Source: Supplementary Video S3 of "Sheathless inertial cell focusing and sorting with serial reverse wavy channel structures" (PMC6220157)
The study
The authors build a microchannel of repeated wavy units in PDMS on glass, with one inlet, no sheath flow and three outlets. They test how particles and cells of different sizes are distributed across the channel when they reach the outlets.

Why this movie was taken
To see single cells at the outlet. The sample is human MCF-7 breast cancer cells (about 19–24 µm) mixed into whole blood diluted 100 times: red cells about 6–8 µm, white cells about 10–15 µm, platelets about 3 µm. About 5% of cells are MCF-7. Flow is 197.60 µl/min in the channel design called pattern 3. High-speed bright-field, greyscale; the MCF-7 cells carry SYTO 9 dye, but no fluorescence is shown here. Single panel: the main channel (125 µm wide, 40 µm high) enters from the left and splits at right into upper (output 1), middle (output 2) and lower (output 3) branches. Dark lines are channel walls. 32,000 frames per second; 15 frames, printed clock 38.81 to 39.25 ms. No scale bar.

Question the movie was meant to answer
Which outlet branches do the MCF-7 cell and the blood cells enter, and where across the channel does each travel?

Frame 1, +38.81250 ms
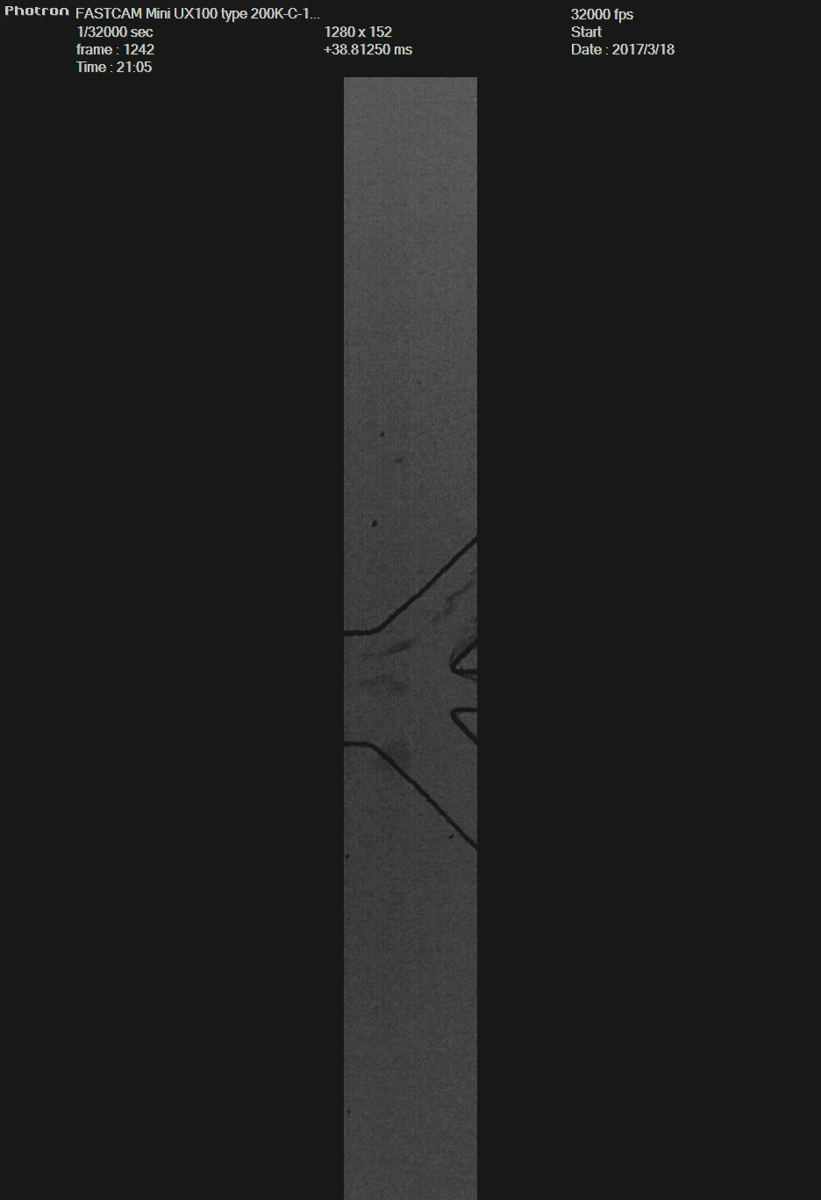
Human MCF-7 cancer cells and diluted blood cells are leaving the wavy channel for a three-way split. They do not steer themselves: in the channel's laminar flow, shear-gradient lift pushes cells away from the midline, wall lift pushes them back from the walls (PMC7280964), and the curved units add secondary flow that drags cells sideways. Lift rises steeply with diameter, so an MCF-7 cell, about half the channel height, should settle differently from a red cell a fifth of that height or less. Deformability also matters, since softer cells tend to sit closer to the channel centre (PMC7570260). The movie tests whether these differences put each cell type on a separate streamline before the branches divide the flow.

At this moment, small cells, probably mostly red cells given their abundance, occupy a lane about 15 µm from the upper wall, and others run obliquely into output 1. A larger, diffuse body travels about 5 µm to the upper-wall side of the midline. At a mean speed of about 0.66 m/s, cells move roughly 20 µm per frame, so its length is exaggerated by blur, but its width across the flow, at least 15 µm, is not. That makes it a candidate MCF-7 cell, although several blood cells side by side could look the same. The diffuse shadow straddling the lower wall extends outside the channel, so I would not call it a cell.

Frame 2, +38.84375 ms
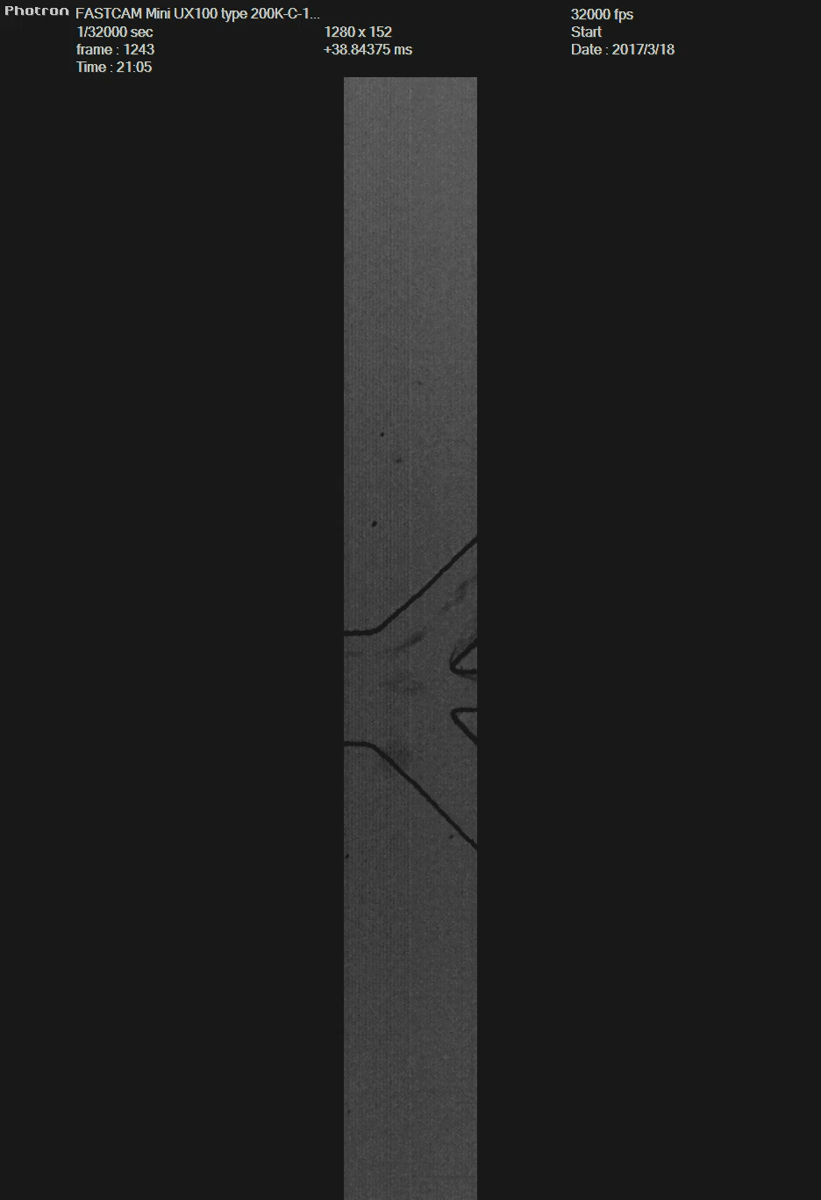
The cells are being carried passively along diverging streamlines, so the position each held across the channel is now deciding its branch. In one frame, the small blood cells that were roughly 15–20 µm from the upper wall move downstream and bend up along the widening wall toward output 1, while the cells ahead of them travel farther into that branch. The larger body near the midline advances almost straight, on course for output 2, though it has not yet reached the opening. It moves about 17–20 µm, slightly farther than the upper cells, as expected where laminar flow is fastest, but blur makes that comparison rough.

The body keeps its place about 58 µm from the upper wall and its width of about 15 µm or more, so its parts travel together. One MCF-7 cell would do that; a tight group of blood cells on neighbouring streamlines is the alternative. Another faint smear appears upstream near the upper wall, which suggests that more blood cells are following that path, perhaps held there by lift and the upstream curves. The shadow at the lower wall stays put while cells move, supporting the view that it is not a cell.

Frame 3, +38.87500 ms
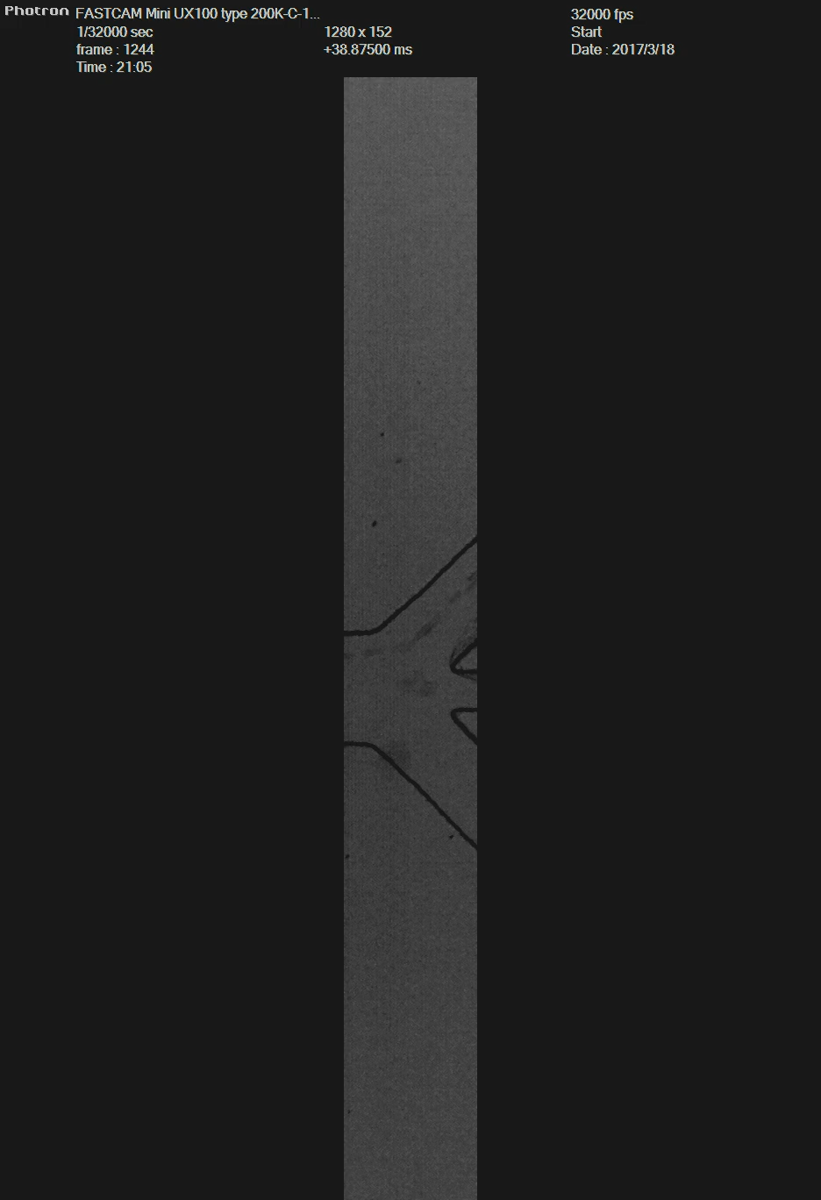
The blood cells are still sorting by the lane they already occupied, and the lane nearer the upper wall is being refilled from upstream. The small cells bending toward output 1 advance roughly 19 µm along the widening wall, with others ahead of them deeper in that branch. Behind them, the faint smear seen last frame has moved downstream, and another has appeared at a similar distance from the wall, about 20–25 µm. Successive cells on one path suggest a preferred lateral position, probably set upstream by lift and secondary flow, although so few cells cannot establish it.

The larger midline body moves nearly straight, roughly 15 µm, and is still short of output 2, so it does not clearly outrun the upper cells. Its blurred outline is shortening along the flow, as less motion blur and the spreading, slowing flow would both produce. It remains about 16 µm wide at half its contrast, too wide for one red cell and close to a small MCF-7 cell, but separate dark patches inside it leave a cell group possible. I see no clear cell in the lower half, apart from the stationary shadow.

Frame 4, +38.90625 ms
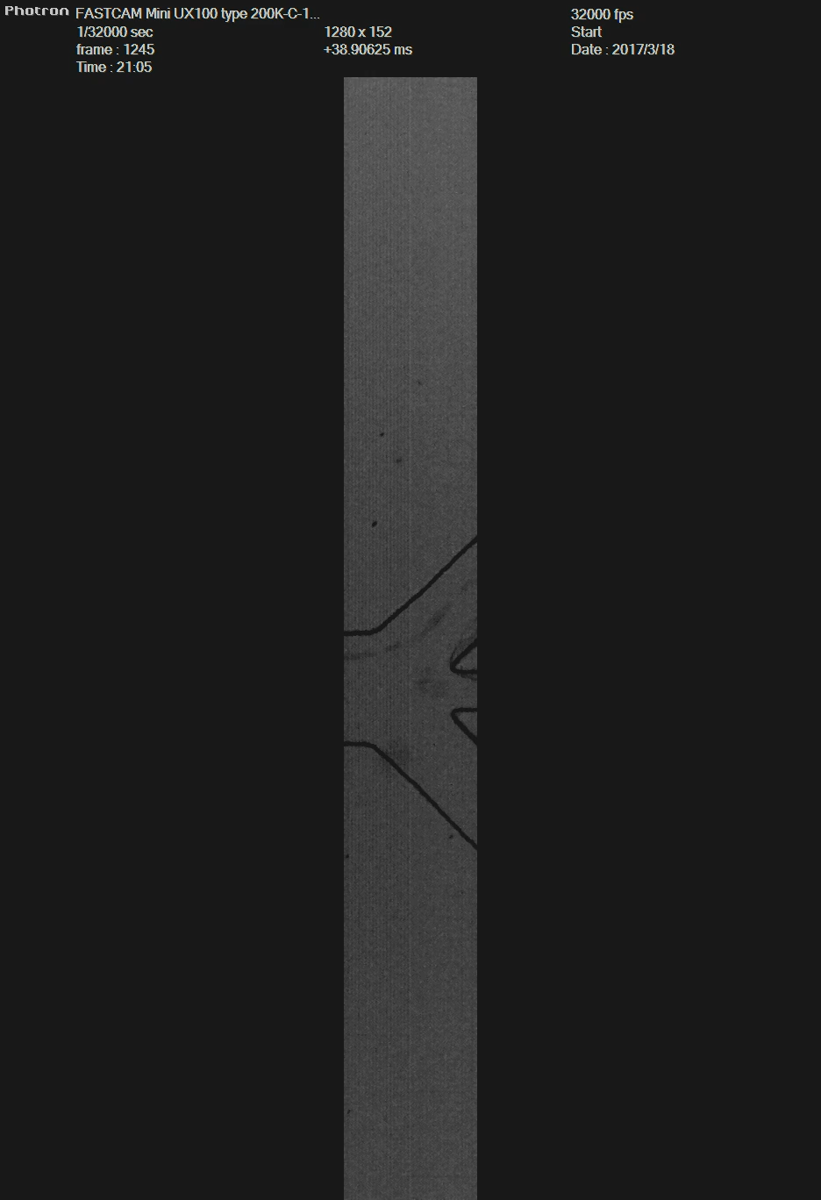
The cells appear to slow as the flow spreads into the widening junction. The small cells still near the end of the main channel advance about 23 µm, while the blood cells curving toward output 1 and the large midline body each move only about 15 µm. The channel is already roughly twice as wide where those are, so the same flow carries them more slowly.

With less blur, the midline body is more compact: about 20 µm across the flow and, once its own movement is subtracted, about 20 µm along it. That fits an MCF-7 cell of 19–24 µm, although its patchy outline still allows a tight group of blood cells. It is just short of the gap between the dividers, level with output 2. A smaller patch sits on its flank, about 40 µm from the upper wall, and is probably a separate small cell. Behind the upper group, the next cells begin to bend along the same path, and an elongated smear follows them at about 25–30 µm from the upper wall. This lane remains occupied, which fits lateral positioning upstream. The lower half still shows no clear moving cell.

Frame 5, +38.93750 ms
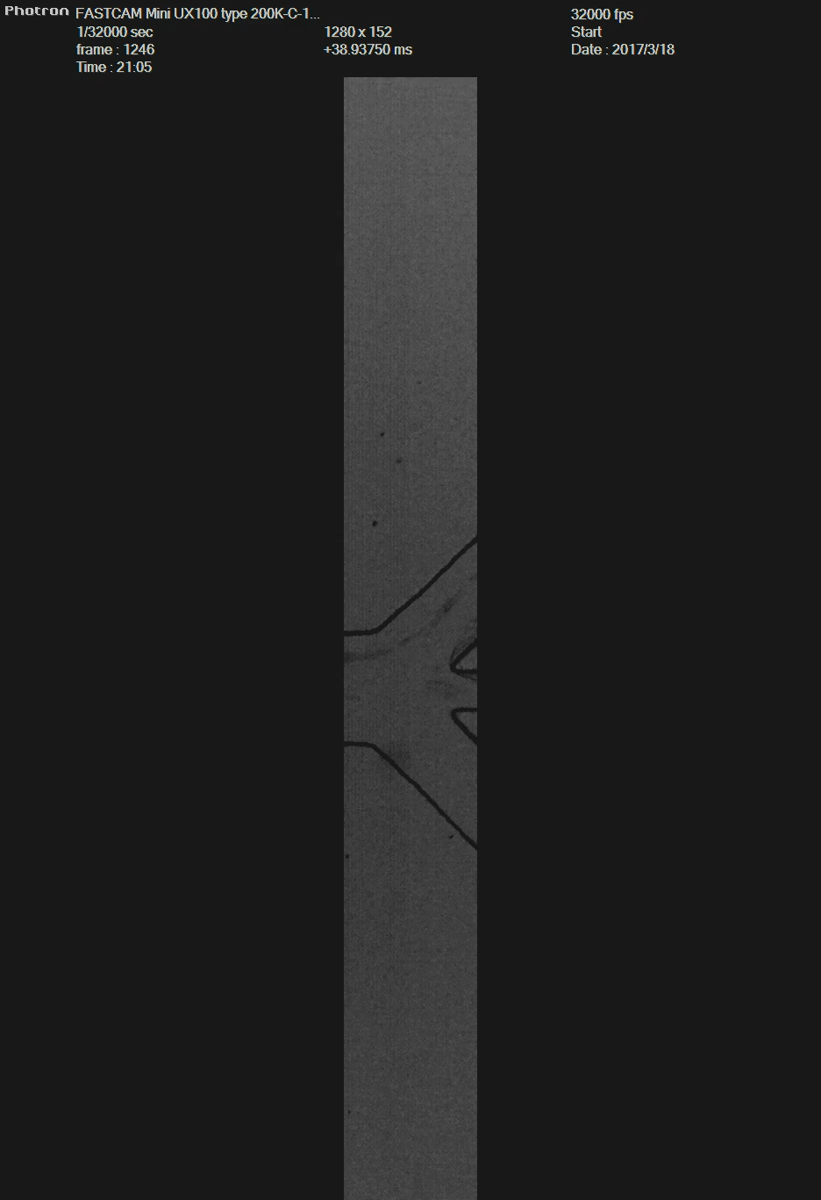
The cells near the midline are now reaching the point where the flow is divided. The large, probable MCF-7 body advances another 14 µm or so, and its leading edge is between the divider tips at the mouth of output 2. It is close to the centre of that opening, which is about 40 µm wide, so it will probably go straight in. The smaller mark on its flank has come clear of it, about 40 µm from the upper wall, and heads almost directly at the upper divider's tip. A few micrometres of lateral position are thus sending neighbours toward different branches.

The upper group is carried about 20 µm farther along the oblique streamlines into output 1, faster than the midline body. The flow may be sharing itself unequally between branches, but blurred smears cannot settle this.

Behind them, another elongated smear about 25 µm from the upper wall keeps that lane filled, which again fits positioning by lift and secondary flow upstream. A faint mark also appears about 10 µm below the midline at the end of the main channel, possibly a new small cell on the output 2 path. No cell is clearly heading for output 3.

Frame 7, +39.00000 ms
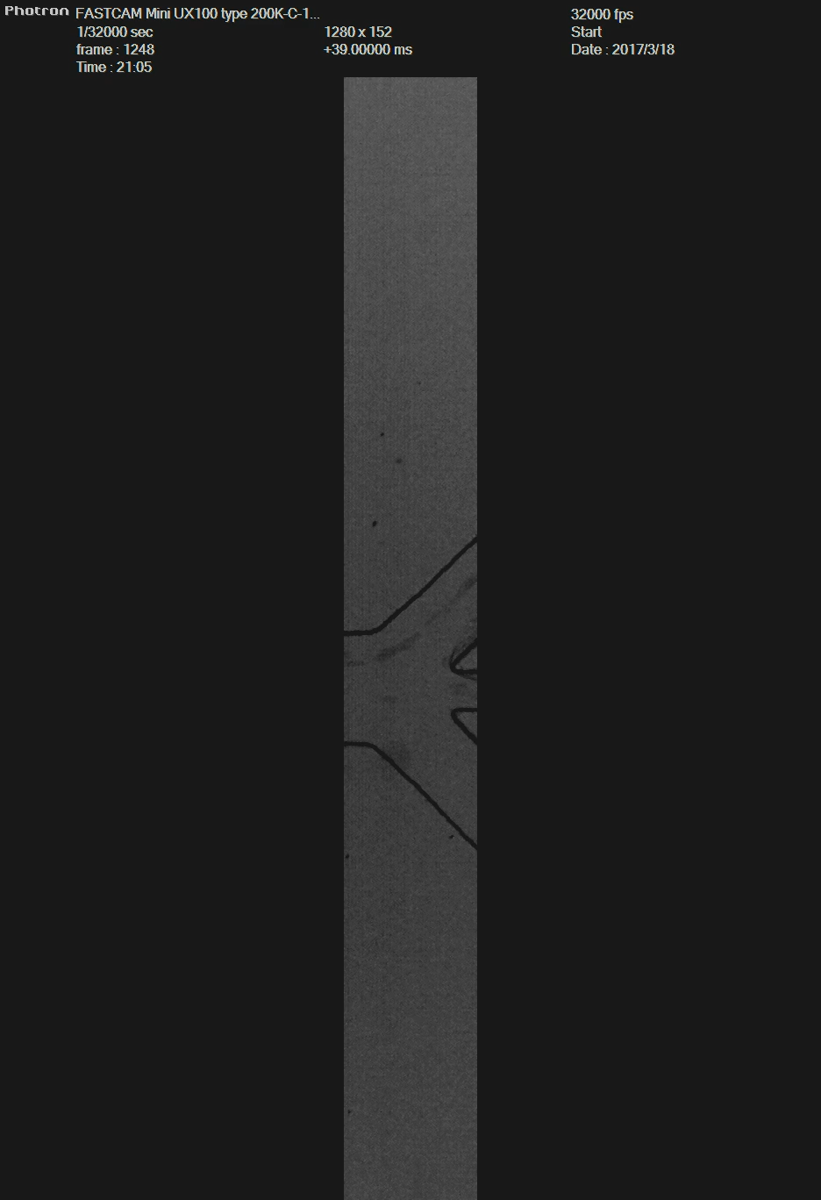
The cells are now being divided among branches. The large, probable MCF-7 body has gone in between the divider tips, near the centre of output 2, with its trailing edge just about level with the tips. The small cell that rode on its flank did not follow: it has drifted toward the upper wall and slowed to about 6–7 µm per frame, and now lies against the upper divider's tip, in the stagnant flow between outputs 1 and 2. It is on the output 1 side. The leading upper-lane cells travel deeper into output 1. The faint mark near the midline is probably a real cell, since it advances about 40 µm in two frames, close to the expected mean flow speed. It sits about 12 µm below the midline, still on course for output 2.

Another elongated smear, about 25 µm from the upper wall, moves a similar distance and begins bending toward output 1, with more behind it. Its length, roughly 25–30 µm, is what a red cell would leave if it moved 20 µm during the 1/32,000 s exposure, so smear width is the better guide to size. That width, about 10–15 µm, suggests blood cells, narrower than the midline body was. No cell is clearly heading for output 3.

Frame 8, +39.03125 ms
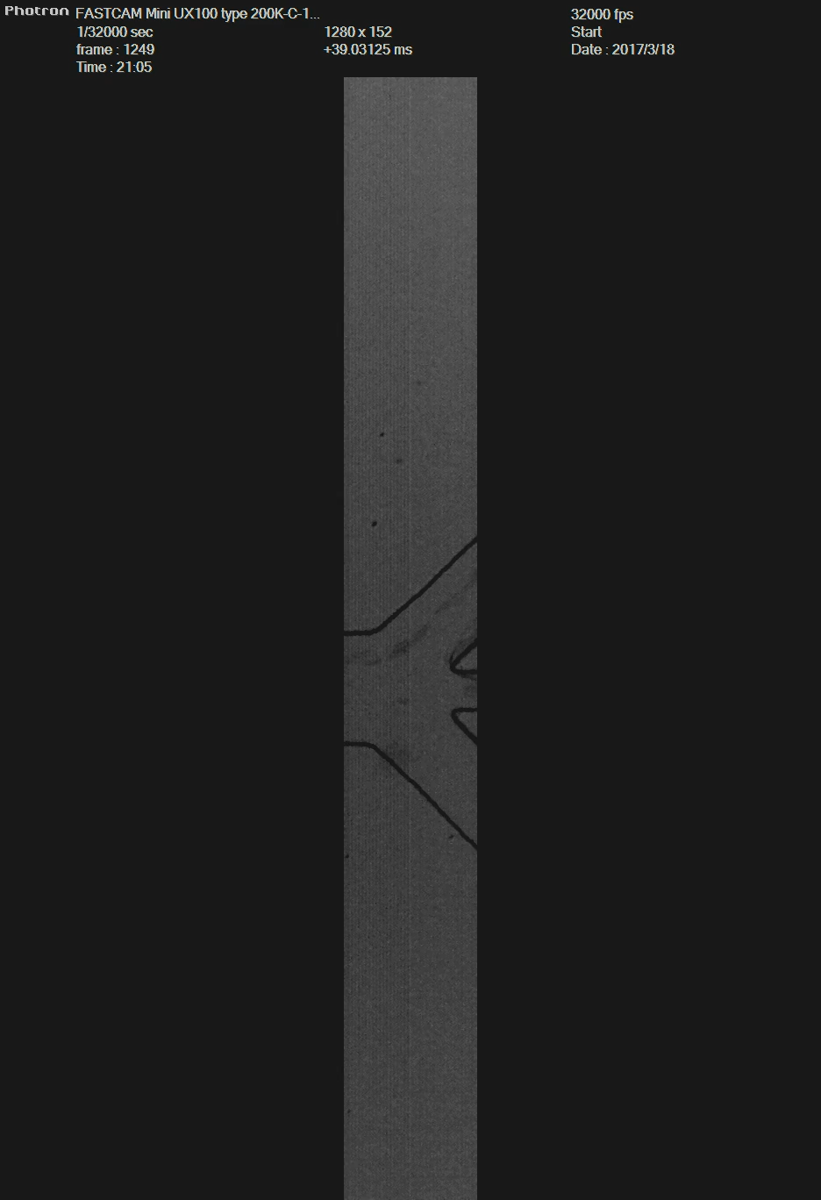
The cells are completing a separation set by where each one lay across the channel. The large, probable MCF-7 body is carried roughly 15 µm farther down output 2 and is leaving view, so its route along the middle branch is observed. The small cell at the upper divider moves only about 4 µm, the slowest of any moving cell here, as it rounds the tip on the output 1 side. The small cell below the midline advances about 17 µm, a little less than its recent average, probably because the flow spreads and slows here. It lies about 14 µm below the midline. If the flow divides roughly into thirds, that is still inside the middle share, but close enough to its edge that output 3 remains possible.

In the upper lane, the elongated smear moves about 18 µm and turns more steeply toward output 1, with cells ahead of it and another smear following at about 30 µm from the wall. This repeated path continues to fit positioning upstream. On size alone, then, the one large body took the middle while most small cells took the upper branch, which is what size-dependent focusing predicts, but a single body without its dye signal cannot prove it.

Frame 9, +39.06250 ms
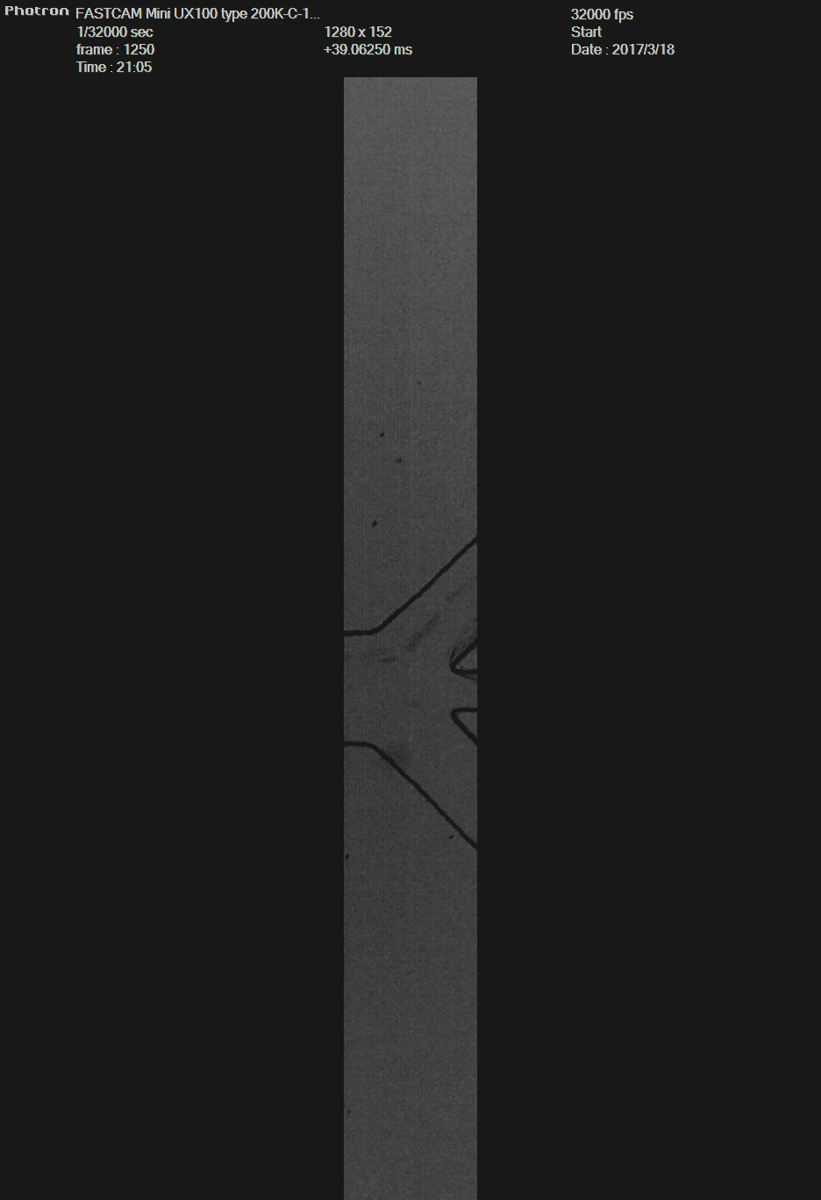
The blood cells keep separating by lane, and the small cell below the midline is now being drawn toward the edge of the middle share of flow. It advances about 13 µm and drifts slightly away from the midline, to about 17 µm below it, nearly level with the inner side of the lower divider's tip. That drift fits streamlines fanning out ahead of a three-way split rather than renewed lift, which would act too slowly to matter here. Output 2 still looks likelier, but output 3 is a real possibility. The large body is no longer distinct between the dividers, consistent with being carried on down output 2.

At the opposite divider, the small cell that reached the tip has picked up speed again, about 8 µm in this frame, and slides along the output 1 side. It did not stick, even though stationary material coats that side of the divider.

In the upper lane, cells inside output 1 move about 15 µm along its wall, while the next elongated smear, about 30 µm from the upper wall, moves roughly 19 µm and has not yet turned. The lane thus stays supplied. No MCF-7-sized body is now in view.

